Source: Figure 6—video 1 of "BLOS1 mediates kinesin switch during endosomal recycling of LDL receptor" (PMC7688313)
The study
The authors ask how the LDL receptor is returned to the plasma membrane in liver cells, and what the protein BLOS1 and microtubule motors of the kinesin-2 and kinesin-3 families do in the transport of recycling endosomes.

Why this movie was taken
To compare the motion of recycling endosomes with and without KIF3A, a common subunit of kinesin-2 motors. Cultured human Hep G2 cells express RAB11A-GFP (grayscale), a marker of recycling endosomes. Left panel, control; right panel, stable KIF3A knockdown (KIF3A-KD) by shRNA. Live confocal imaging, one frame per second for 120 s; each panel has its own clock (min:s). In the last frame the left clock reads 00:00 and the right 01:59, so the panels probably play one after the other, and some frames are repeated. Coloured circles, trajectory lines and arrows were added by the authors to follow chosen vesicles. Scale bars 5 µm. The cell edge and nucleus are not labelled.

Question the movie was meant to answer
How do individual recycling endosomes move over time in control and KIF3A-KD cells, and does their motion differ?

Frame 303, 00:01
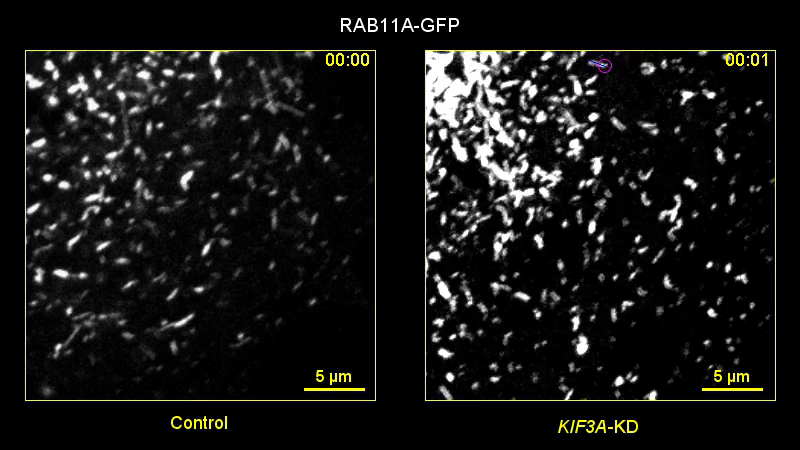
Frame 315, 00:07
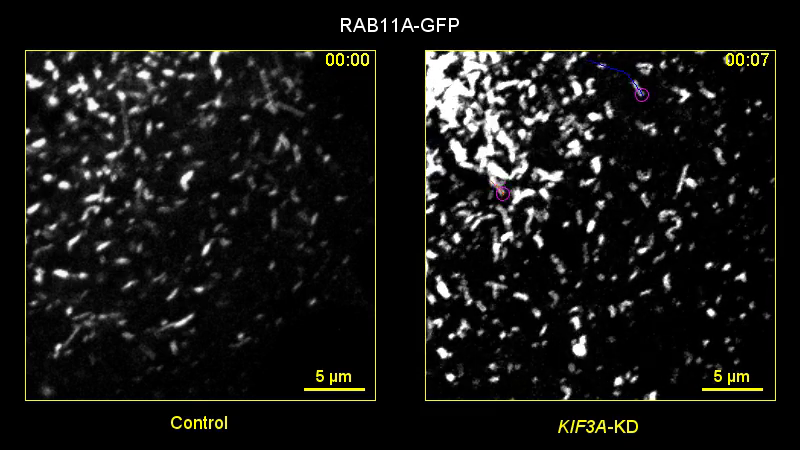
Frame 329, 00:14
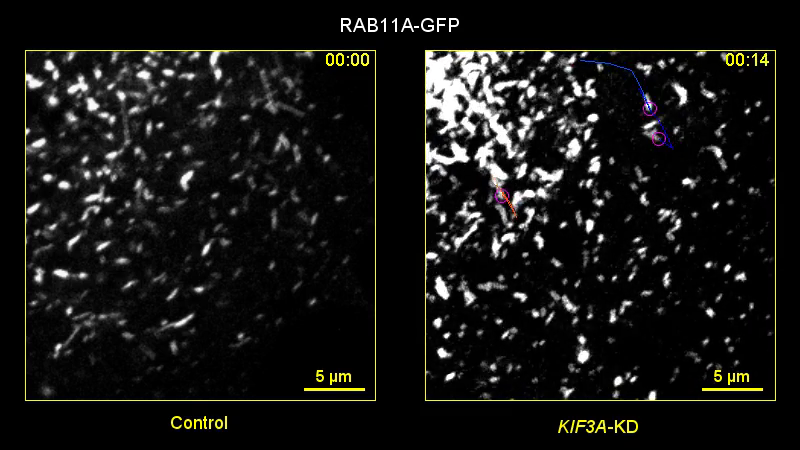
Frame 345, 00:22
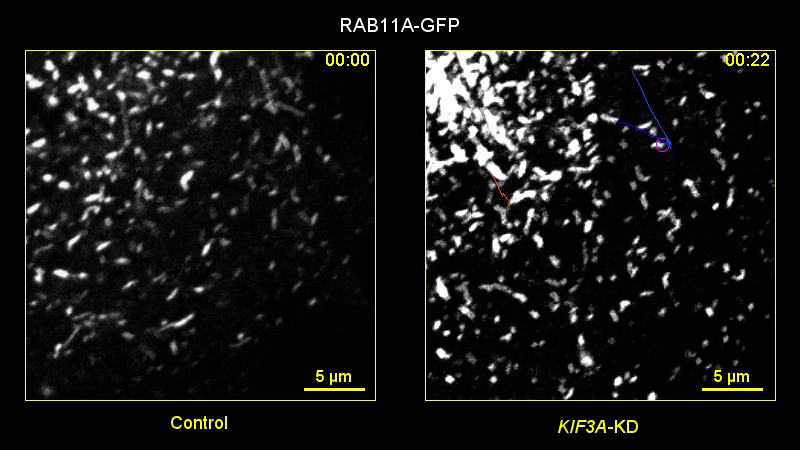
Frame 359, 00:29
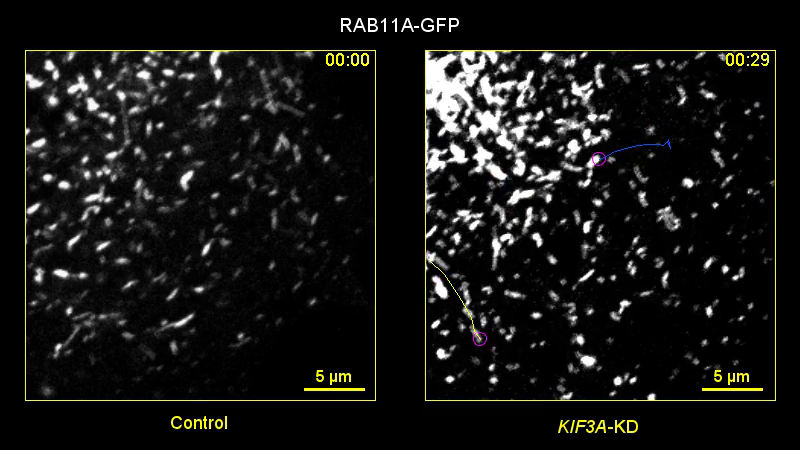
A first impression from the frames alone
One turning node: carriers arrive by a common arc but leave on several different lines. Seen: four followed RAB11A carriers (00:00-00:16, 00:10-00:29, 00:34-00:57, 01:19-01:41) set out from nearby points. They follow similar arcs and stall or turn within about 1-1.5 µm of one spot. Their return lines fan out, and none retraces the arc. Known: kinesins and dynein can exchange control at microtubule ends and crossings. Inference: the node is a lasting crossing, bundle end or contact site where carriers are handed to other microtubules. The net loss of progress in this cell could then come from local track layout as much as from loss of KIF3A.

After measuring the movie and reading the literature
One shared turnaround spot for endosomes in KIF3A-knockdown cell
In the one filmed liver cell with reduced KIF3A, a motor subunit, four of ten marked recycling endosomes travelled out along the same curved route and turned back within a micrometre of one spot, leaving on two or three lines; a lasting crossing in the cell's tracks would explain this, but no tracks were labelled.

The decisive test cannot be run: no microtubules are labelled in this movie, and my unselected tracking found only one of four known turns. What follows rests on carriers the authors chose, in one knockdown cell.

Recycling endosomes ride outward on kinesins and inward on dynein. The paper argues that without KIF3A they fail at microtubule crossings and turn back. The first reader noticed that several marked carriers turn at one place. That is seen: four of ten hand-separated carriers follow one arc and turn within 0.87 µm of each other, between about 12 and 95 s. A fifth, unmarked carrier slows there too. Parked spots do not drift.

How unlikely is it? Against random turning along their own tracks, p = 0.0005 for the four; confined to the outer half of the arc, p = 0.016. These are post hoc. Several findings count against a simple gate. Exits are two or three lines, not four. Some signal extends beyond the spot at 61 s. From about 46 s another RAB11A object is parked there; the first two carriers turned without it, but those two alone are not significantly clustered (p = 0.05-0.20). Carrier C stalled longest 3 µm earlier. Automatic linking gave p = 0.36, though it merged carriers. In the BLOC1S1 knockdown none of 12 reversals share a site. Control, with ten linked tracks and seven pauses, shows no shared pause site, but is too small to show absence.

A crossing or other fixed track feature remains the best explanation, by inference. The paper's counts at identified crossings, 78.7% reversal in knockdown against 10.1% in control over five cells each, support it. The two supplied movies captioned as passage and reversal at crossings are the same footage here, so I count them once.

Pause, reversal, changed track and crossing are all already in the source, and Figure 6b example 1 matches carrier D. Fixed pause sites shared by many vesicles are known in worm axons, where parked cargo is a recognised confound. What is left is the repeated use of one site by four marked carriers in one cell, so these events are not clearly independent. That local layout rivals KIF3A loss as the cause is not supported: microtubule growth is unchanged and failure rises across cells. This is a small, ordinary extension. Labelled microtubules, with all carriers followed through the same crossings with and without KIF3A, would settle it.

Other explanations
Microtubule plus end or bundle end (about 15%, included in the 70%). For: the marked carriers stop there; in worm axons, sites of repeated vesicle pausing are taken as microtubule ends (PMC7873188). Against: some signal goes beyond.
Chance plus author selection (about 15%). For: tracks chosen to show reversal; a shared arc makes nearby turning likelier; A and B alone p = 0.05-0.20. Against: all four p = 0.0005-0.016; the unmarked carrier also slows there.
Parked endosome as roadblock or fusion partner (about 10%). For: present when C, D and the unmarked carrier arrive. Against: absent when A and B turned.
ER or other organelle contact (about 5%). ER contacts restrict endolysosome motility (abstract only); untested here.
Mislinked carriers at the crowded spot, especially C, could change exits but not the common arrival point seen in the kymograph. Drift or splice: not supported.

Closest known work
PMC7688313 (source, passages opened): same movie; same reversal, changed track and intersection mechanism; does not map several carriers to one site.
PMC7873188 (passages opened), nearest outside paper: vesicles in worm axons repeatedly pause at fixed positions taken as microtubule ends, others traverse the same positions, and sites with stalled vesicles are excluded as confounded. Differs: axon, synaptic precursors, no KIF3A loss, reversals rare.
PMC5482975 (passages opened): endolysosomes pause at tight intersections; cites Bálint 2013 that they pass, pause, switch or reverse. Differs: lysosomes; no shared-site count in the passages read.
PMC7710357 (passages opened): motor positions when Rab6 vesicles reverse; no shared site in the passages read.
PMC10662051 (abstract only): kinesin-3 plus dynein vesicles reverse without regulators.
Left as new: four marked RAB11A carriers in one KIF3A-KD cell using one turning site.

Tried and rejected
Unselected spot tracking: 1 of 4 known turns recovered, so its null (p = 1) is uninformative. Automatic circle linking in KD: merged carriers, p = 0.36; replaced by hand separation. Control circles: none found at first, recovered with a looser threshold; my earlier statement that control linking failed was wrong. Occupancy at the spot: inconclusive. Parked endosome as the cause for A and B: rejected, spot empty. Four separate exits: rejected, two or three. Figure 7 videos 2 and 3 as independent support: rejected, same footage.

